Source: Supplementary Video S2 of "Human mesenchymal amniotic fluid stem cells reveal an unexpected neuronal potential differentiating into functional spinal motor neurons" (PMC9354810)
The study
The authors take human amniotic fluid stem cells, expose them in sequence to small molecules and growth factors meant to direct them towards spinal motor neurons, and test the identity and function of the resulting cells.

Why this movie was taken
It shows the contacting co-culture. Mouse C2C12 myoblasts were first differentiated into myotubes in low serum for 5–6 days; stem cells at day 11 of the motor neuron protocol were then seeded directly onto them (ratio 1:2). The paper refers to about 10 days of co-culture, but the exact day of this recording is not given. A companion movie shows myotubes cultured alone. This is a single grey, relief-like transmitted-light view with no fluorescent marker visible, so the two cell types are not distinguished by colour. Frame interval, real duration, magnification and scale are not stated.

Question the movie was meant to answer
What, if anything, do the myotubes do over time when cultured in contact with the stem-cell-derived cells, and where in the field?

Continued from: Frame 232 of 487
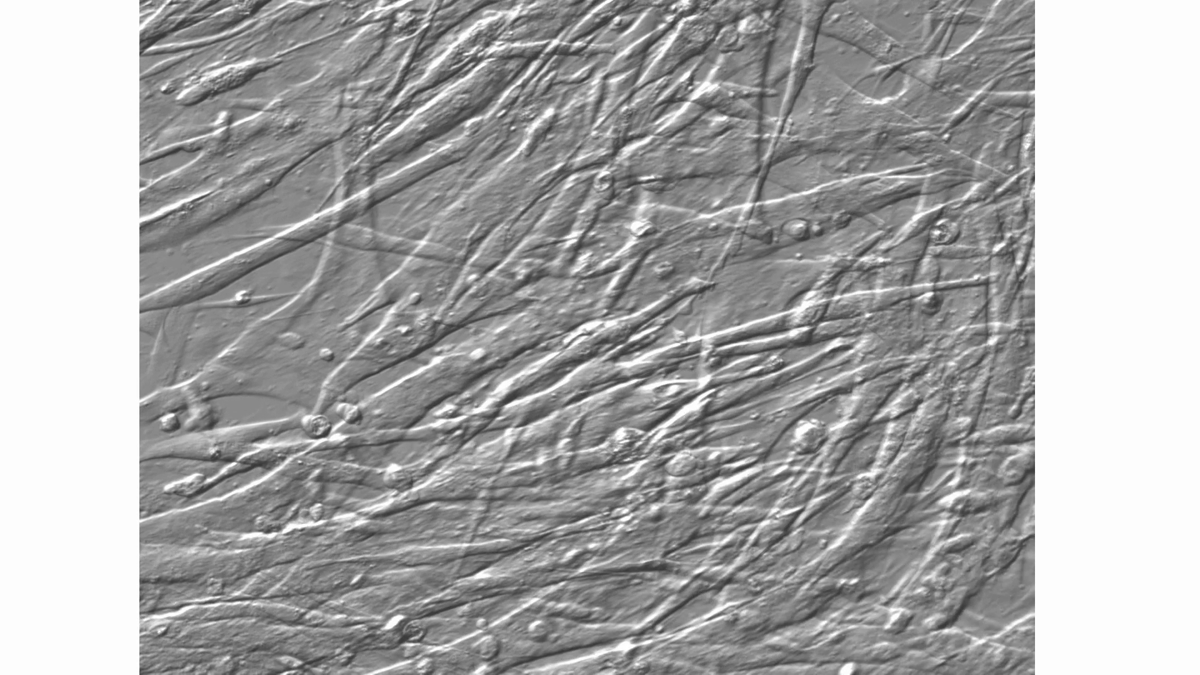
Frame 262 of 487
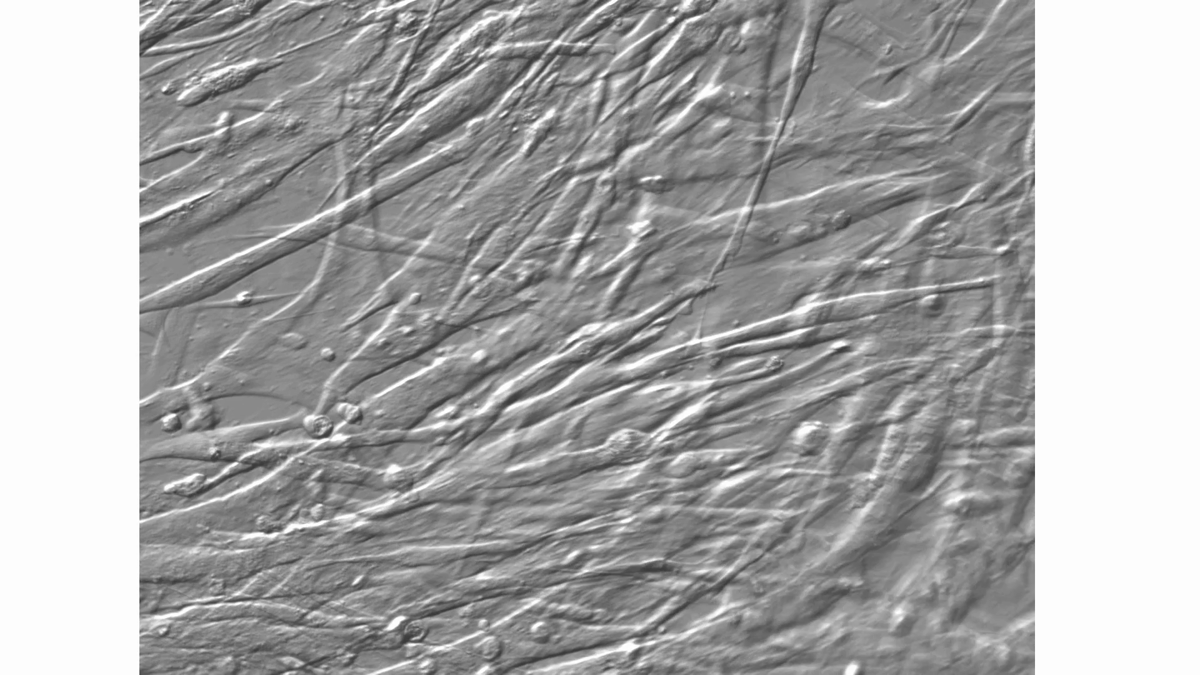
The myotubes are probably starting a fifth contraction, again close to schedule. The sheet lies still through frame 255 and creeps slightly outward on the right at 256. By frame 262 the lower-right bundle has blurred strongly, while the rounded cells riding on it have shifted only a little, outward and not yet inward. This is the height change that preceded the third and fourth pulls, and it starts about 60 frames after the fourth began. The inward pull itself has not yet appeared.

The softening reaches into the centre and upper right, but far-left cells stay sharp, so the sheet seems to tilt or lift on one side. A few long fibres crossing the blurred region stay crisp, which suggests that stacked fibres lie or move at different heights. Probably early calcium release is tensing some myotubes and lifting their attached neighbours before the main shortening.

The steady interval favours a single recurring driver over random independent twitches, but it could still be a self-firing myotube or neuronal input.

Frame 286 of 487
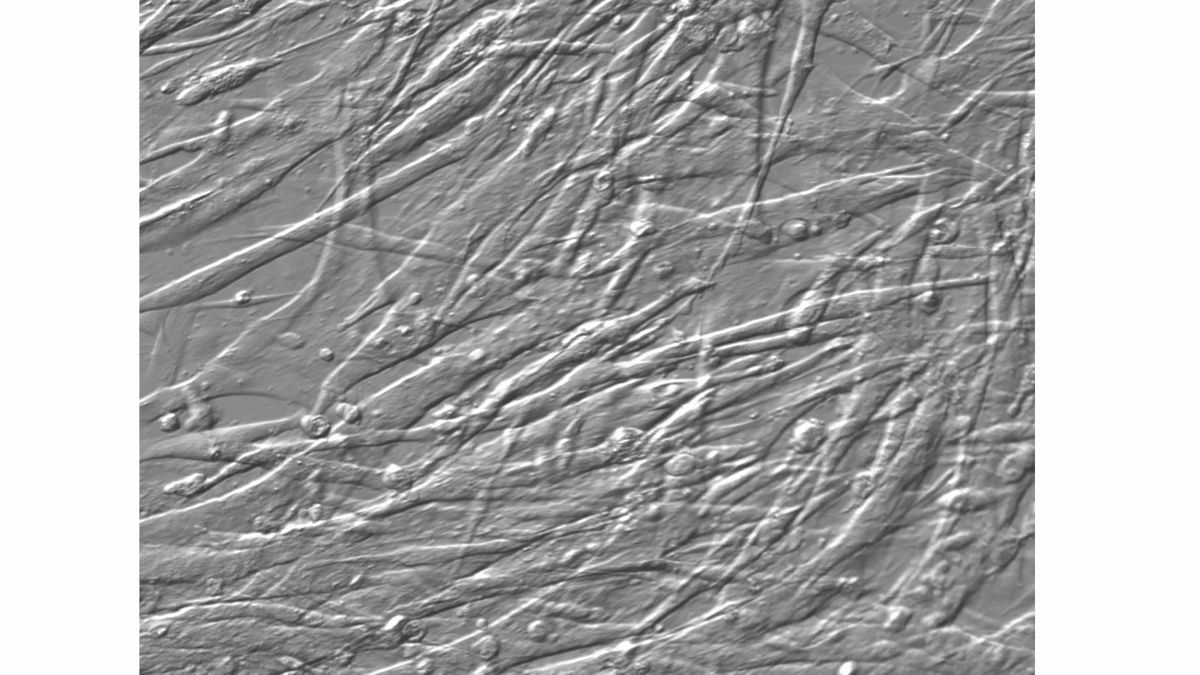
The central myotubes have completed a fifth contraction and largely relaxed. The lower-right bundle stays out of focus, with little sideways movement, through frame 266. By frame 270 the centre and right have moved inward and the bowed fibres are sharpening, and they stay shortened through frame 278. By frame 282 the bundle blurs again as its cells move partway out, and by frame 286 they are almost back and the fibres are sharper. Far-left cells barely move.

The full sequence of height change, inward pull, second height change and recoil has now recurred. Calcium probably rises in the same coupled fibres each time, then returns to its stores so that myosin lets go and stretched neighbours restore their length. Intact adhesions and similar recoil suggest little fatigue.

The movie catches this cycle at slightly different stages of the pull than earlier cycles, so it is a new contraction and not a replayed clip. The recurring interval is therefore a property of the culture. The trigger, muscle or neuron, remains unresolved.

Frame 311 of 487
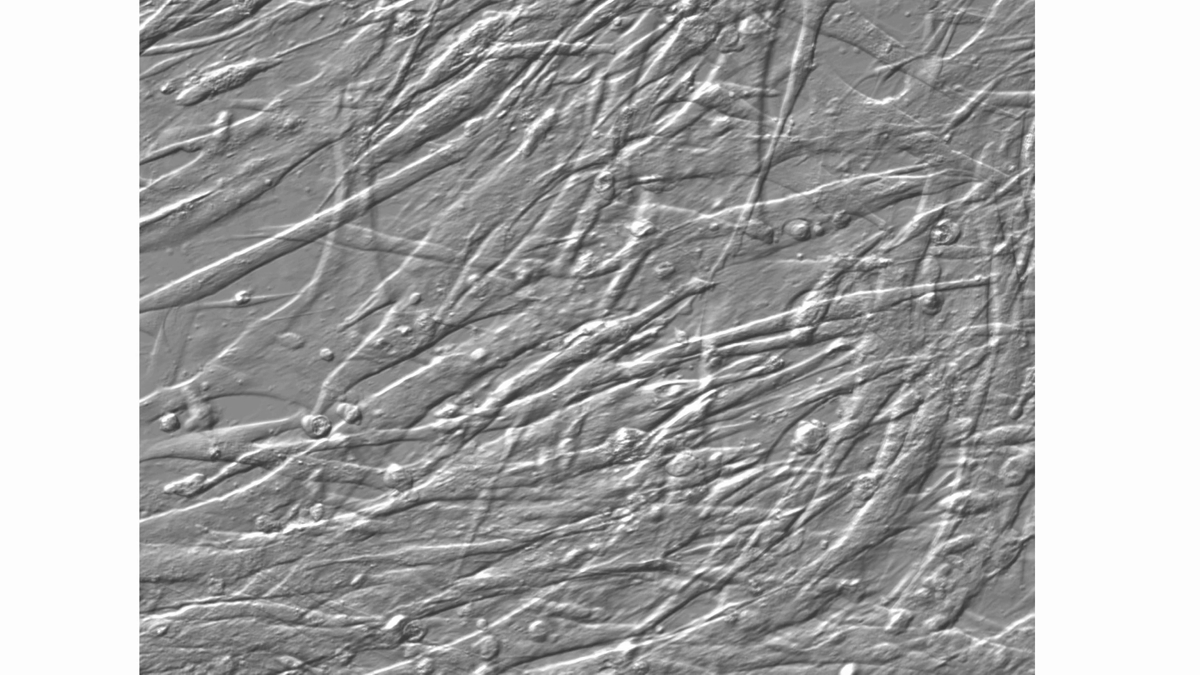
The right-hand myotubes finish relaxing after the fifth contraction and then rest. Between frames 290 and 294, the rounded cells riding on the lower-right bundle settle slightly further outward, away from the centre, and the upper fibres of that region drop with them. After that, the layer holds still through frame 311, with the thick fibres sharp along their usual curve and the far-left cells unmoved.

The last bit of recoil is much smaller than the main release before it. It probably reflects residual tension fading as the remaining calcium is pumped back into its stores, with stretched neighbours and adhesions pulling the fibres to their resting length. The return to nearly the same arrangement again suggests that the contacts are not slipping.

If the roughly 60-frame spacing holds, the next height change should begin near frame 320. The rest itself cannot tell a recovering pacemaker-like myotube from muscle awaiting neuronal input.

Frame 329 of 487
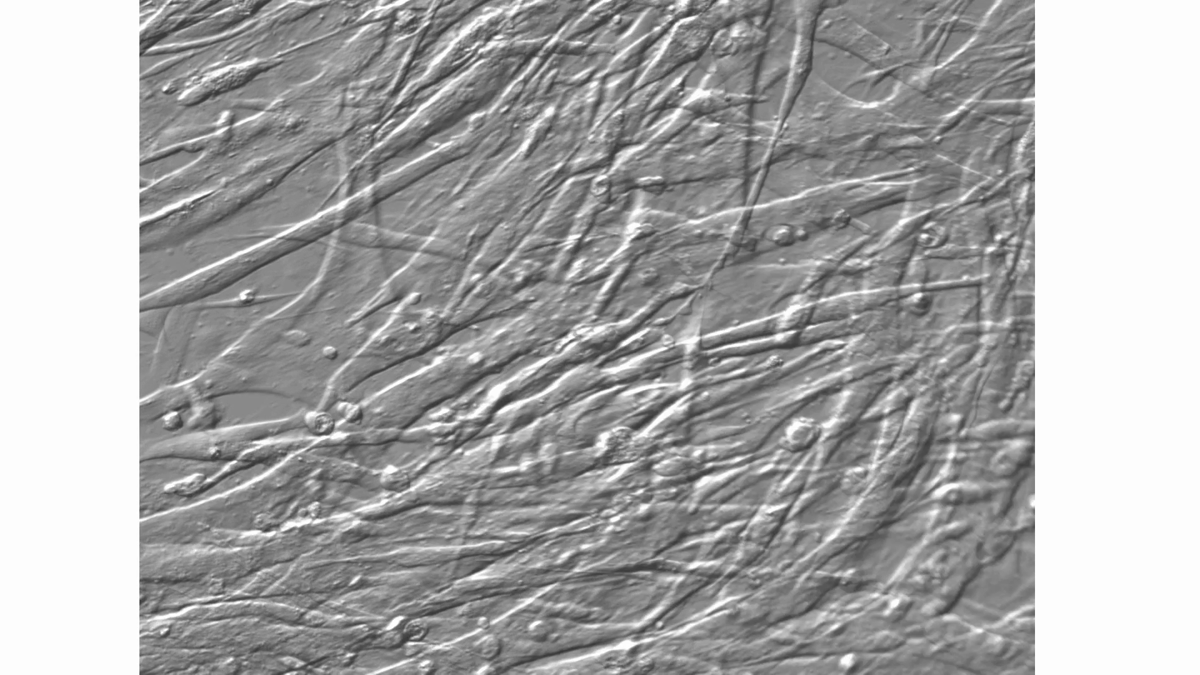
The central myotubes have contracted a sixth time, on the predicted schedule. The sheet rests through frame 316, then softens and edges slightly outward on the right at 317. By frame 323 the lower-right bundle has blurred abruptly with little sideways movement, while the centre is just starting inward. By frame 329 the fibres are sharpening in a shortened state: the centre and the rounded cells on the right have moved inward, and the thick myotubes bow more tightly. Far-left cells shift only slightly the opposite way.

The lower edge rises while cells near the upper right edge move inward and down, so tissue converges from both sides. The main shortening probably lies in the central fibres, and the strongly displaced lower-right bundle may be partly a passenger. Probably calcium release first tenses and tilts the sheet, then actin and myosin shorten the fibres against their attached neighbours.

The cycle again comes about 60 frames after the last, supporting a recurring driver. It still does not separate a self-firing myotube from neuronal input.

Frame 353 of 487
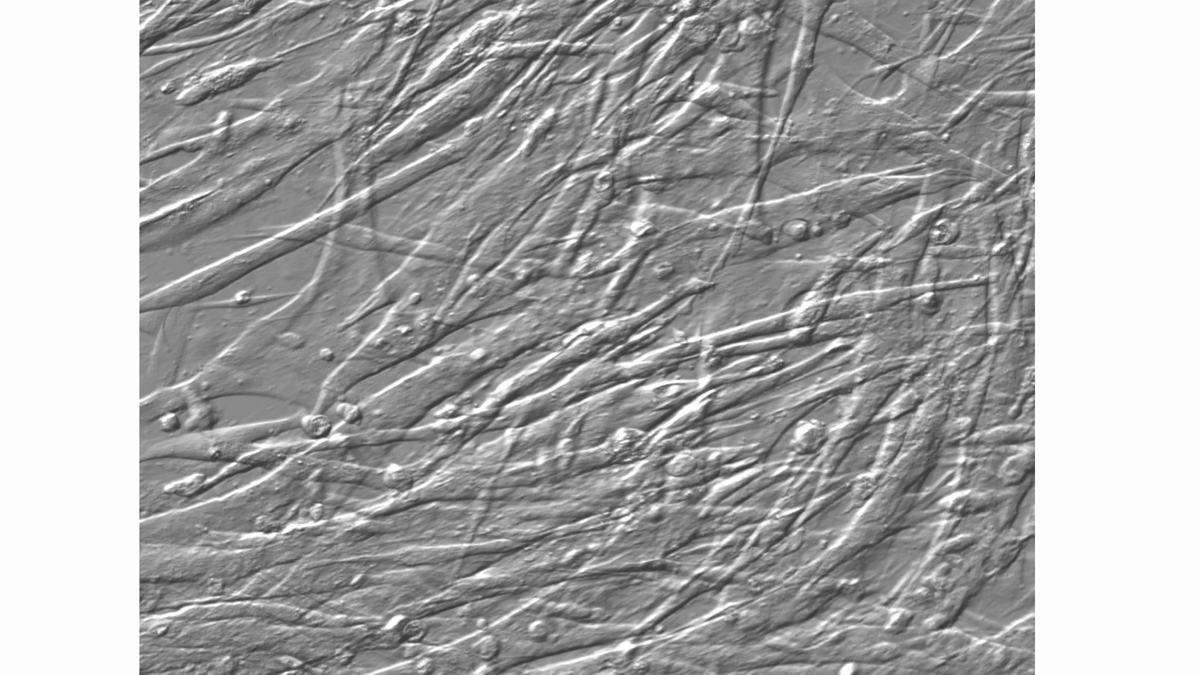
The central myotubes have finished a sixth contraction and relaxed. At frame 329 they were still only partly shortened. By 337, the cells riding on the lower-right bundle have been drawn a little further toward the centre and the thick bowed fibres are sharp. By 341 the bundle has blurred again and those cells have moved outward. The rounded cells near the crossing fibres above have already made more than half of their return, so tension falls during the height change and not only after it. By 349–353 the fibres are sharp and near their resting curve.

Cells at the upper edge move up and outward as the lower edge drops, and far-left cells shift slightly left. This spread from the middle supports shortening of fibres between these regions. Probably calcium returns to its stores, myosin detaches, and stretched neighbours and adhesions supply the recoil.

The complete, repeatable release still suggests little fatigue, but a self-firing myotube or neuronal input could drive it.

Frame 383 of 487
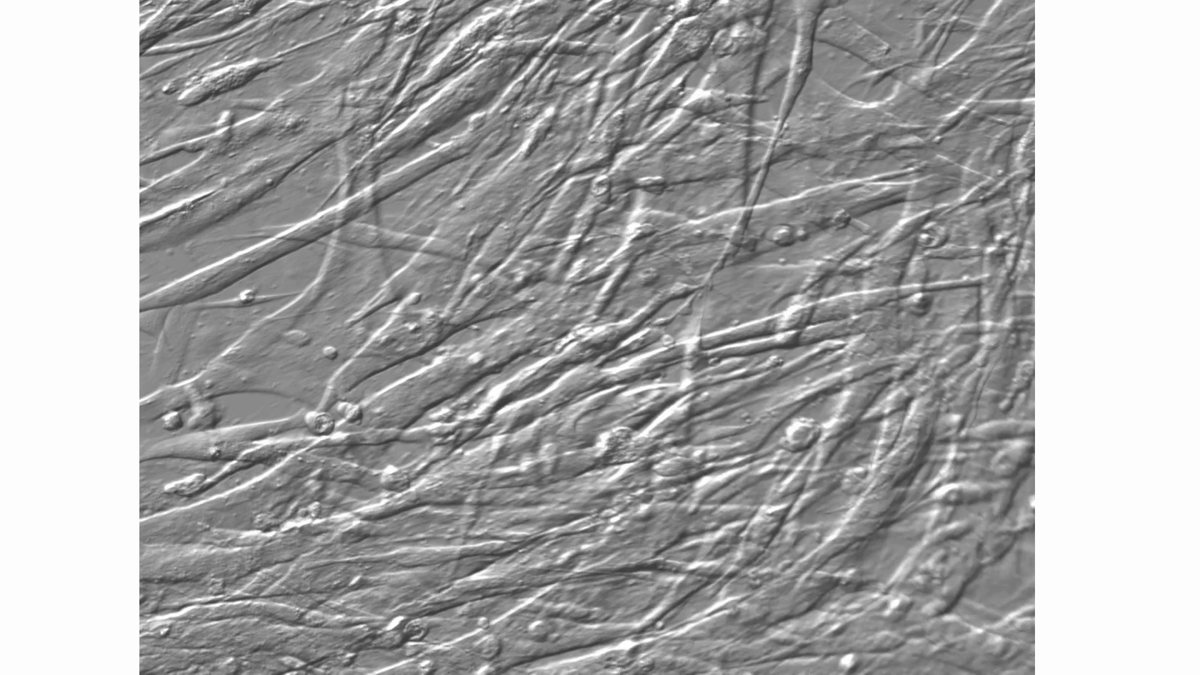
The central myotubes have contracted a seventh time, after a shorter rest. The sheet holds still through frame 370, then softens and edges slightly outward on the right at 371. By frame 378 the lower-right bundle is strongly blurred while its rounded cells have hardly moved sideways. By frame 383 the pull itself has appeared: those cells and the centre have moved inward, the lower edge has risen, cells near the upper edge have moved down toward the centre, and far-left cells edge slightly the other way. The bowed fibres are sharpening, but the extreme lower right is still soft, so shortening may not be finished.

Probably calcium release again tensed and lifted the sheet before actin and myosin drew the coupled fibres together. This cycle began about 55 frames after the sixth, against about 60 for the earlier intervals. The missing time is spent at rest and the contraction itself runs as before, as if the driver fired slightly early; because it equals about one sampled image, a single lost image would look the same. Either a self-firing myotube or neuronal input could vary this much.

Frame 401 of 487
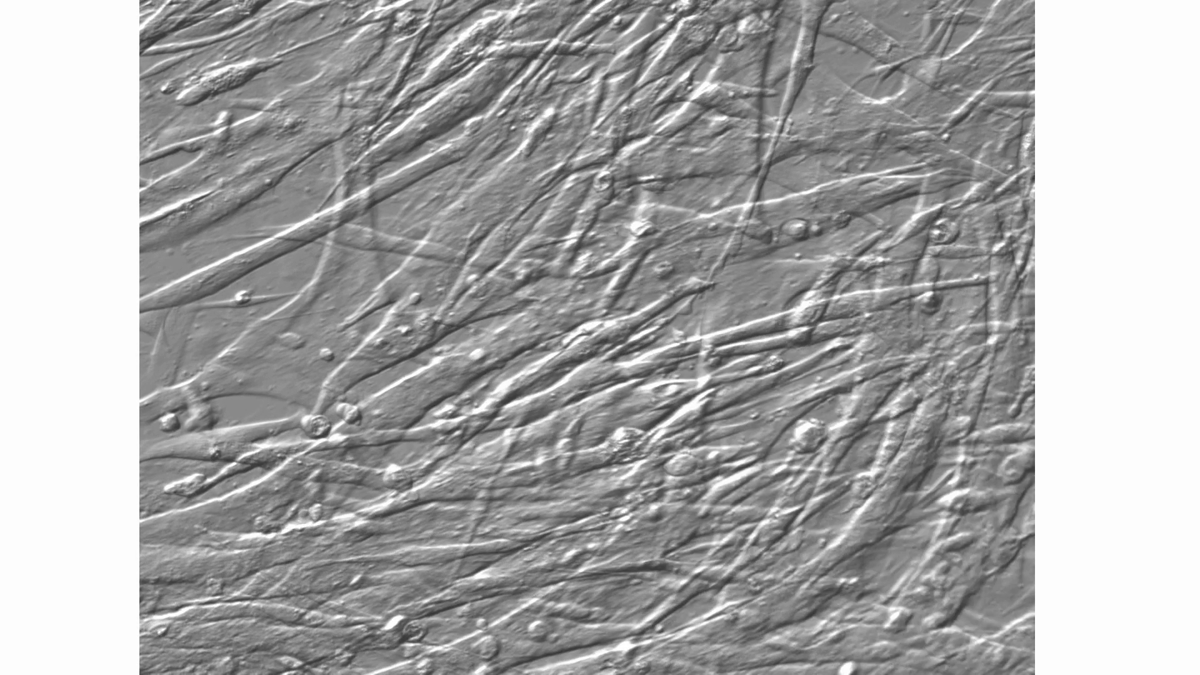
The central myotubes have finished a seventh contraction and largely relaxed, through the same sequence as before. Shortening was incomplete at frame 383: by frames 389–392 the lower-right cells are drawn slightly further toward the centre and the extreme corner sharpens. By frame 395 that bundle blurs again as its rounded cells move about halfway back outward. By frame 401 it is sharp, the lower edge has dropped, and upper-right cells have moved up and outward while far-left cells are back near rest, so tissue spreads from the middle.

Probably, falling calcium lets myosin detach unevenly, and stretched neighbours restore the length. From first softening to near-complete recoil the cycle again takes about 30 frames, as in the sixth, so the contraction keeps its duration even though it came early. That fits a fixed excitation and relaxation sequence in the muscle whose start time can vary. The sheet is sampled in steps of about six frames, so finer differences in timing would be hidden. Whether muscle or neuron sets the rhythm remains open.

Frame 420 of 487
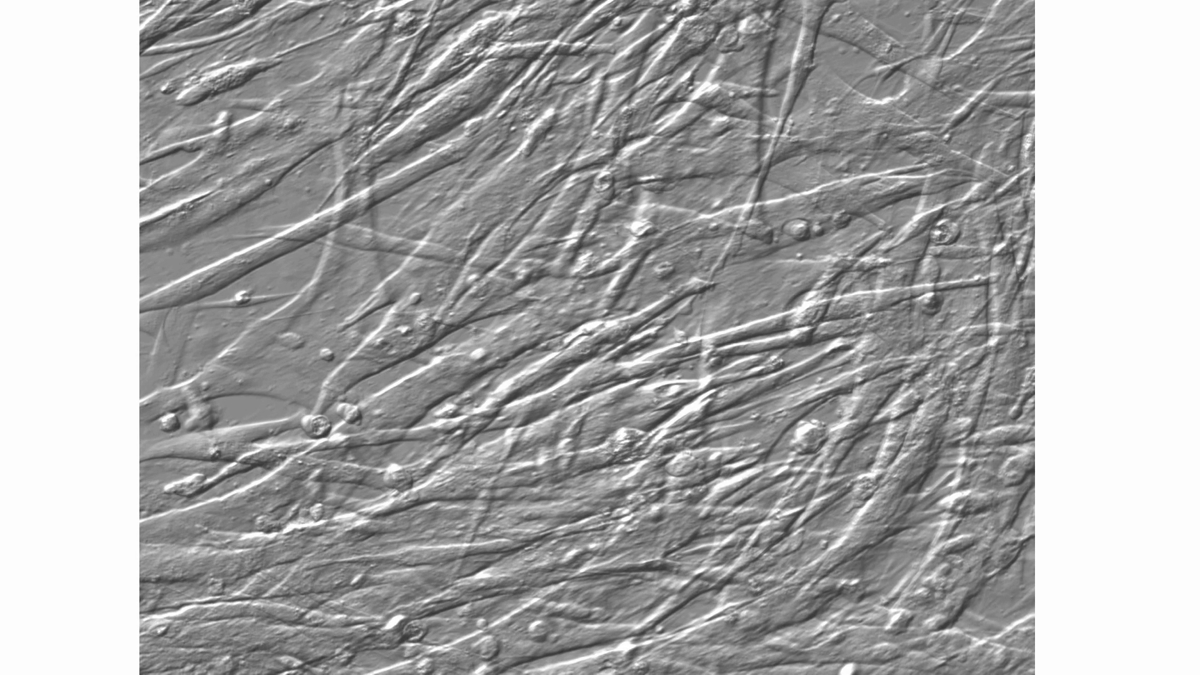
The right-hand myotubes are at rest after the seventh contraction, with only a trace of recoil left. A few rounded cells on the central and lower-right bundles lie very slightly further outward than at frame 401. Otherwise the thick fibres keep their resting curve, the lower-right bundle stays sharp, and far-left cells do not move. No height change or inward pull occurs anywhere in the layer.

The small final shift resembles the one after the fifth contraction and probably reflects residual tension fading as the last calcium is pumped back into the sarcoplasmic reticulum. Fibres returning to the same arrangement after seven pulls suggests that their adhesions still bear the load without obvious slippage.

If the spacing of 50–60 frames holds, the next height change should begin around frames 428–438. This silence fits a membrane or calcium store recovering between self-generated firings, and equally muscle waiting for a neuronal signal.

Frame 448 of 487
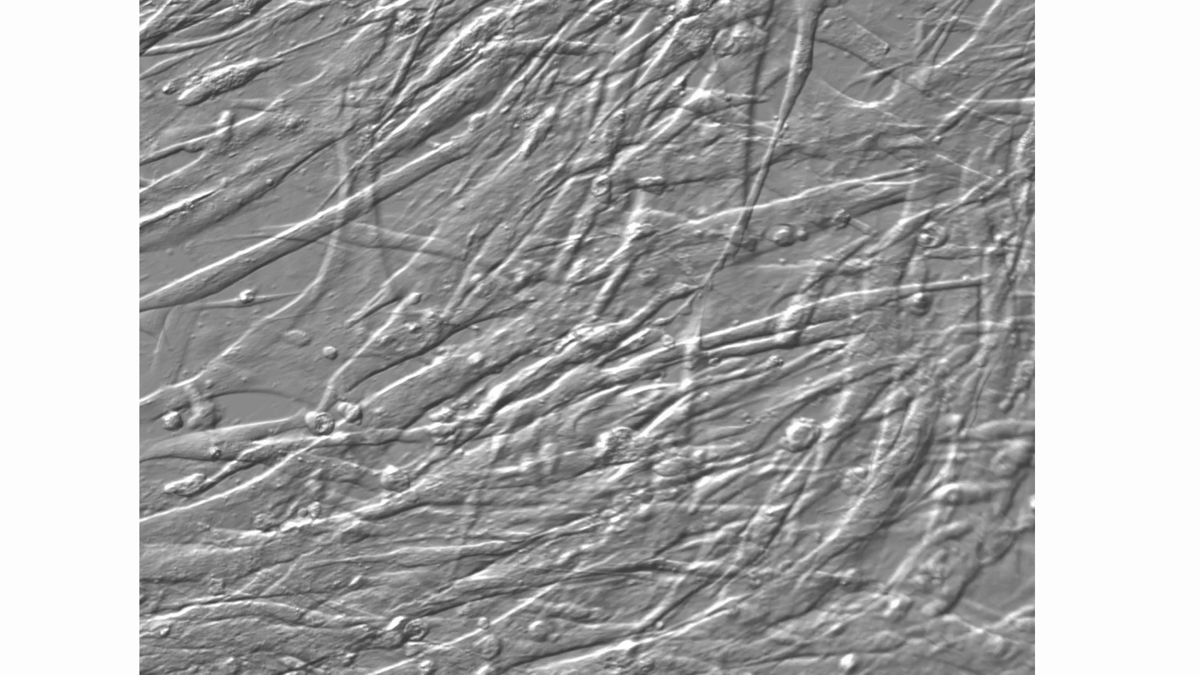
The central myotubes have contracted an eighth time. They rest through frame 431, then the right-hand fibres soften and edge slightly outward at 432. By 439 the lower-right bundle is strongly blurred with its rounded cells hardly moving sideways. By 448 those cells and the centre have moved inward, the lower edge has risen, upper-right cells have moved inward and down, and far-left cells have edged slightly toward the centre. The thick myotubes bow more tightly; the extreme lower-right corner is still soft, so shortening is probably unfinished.

As before, calcium release probably tenses and tilts the sheet before actin and myosin draw the coupled fibres together. The long fibre crossing the blurred bundle stays crisp, so the height change differs between stacked fibres.

This interval is back to about 60 frames. Apart from the early seventh contraction, all the intervals so far agree to within about one frame. A steady driver fits, whether a self-firing myotube or neuronal input.

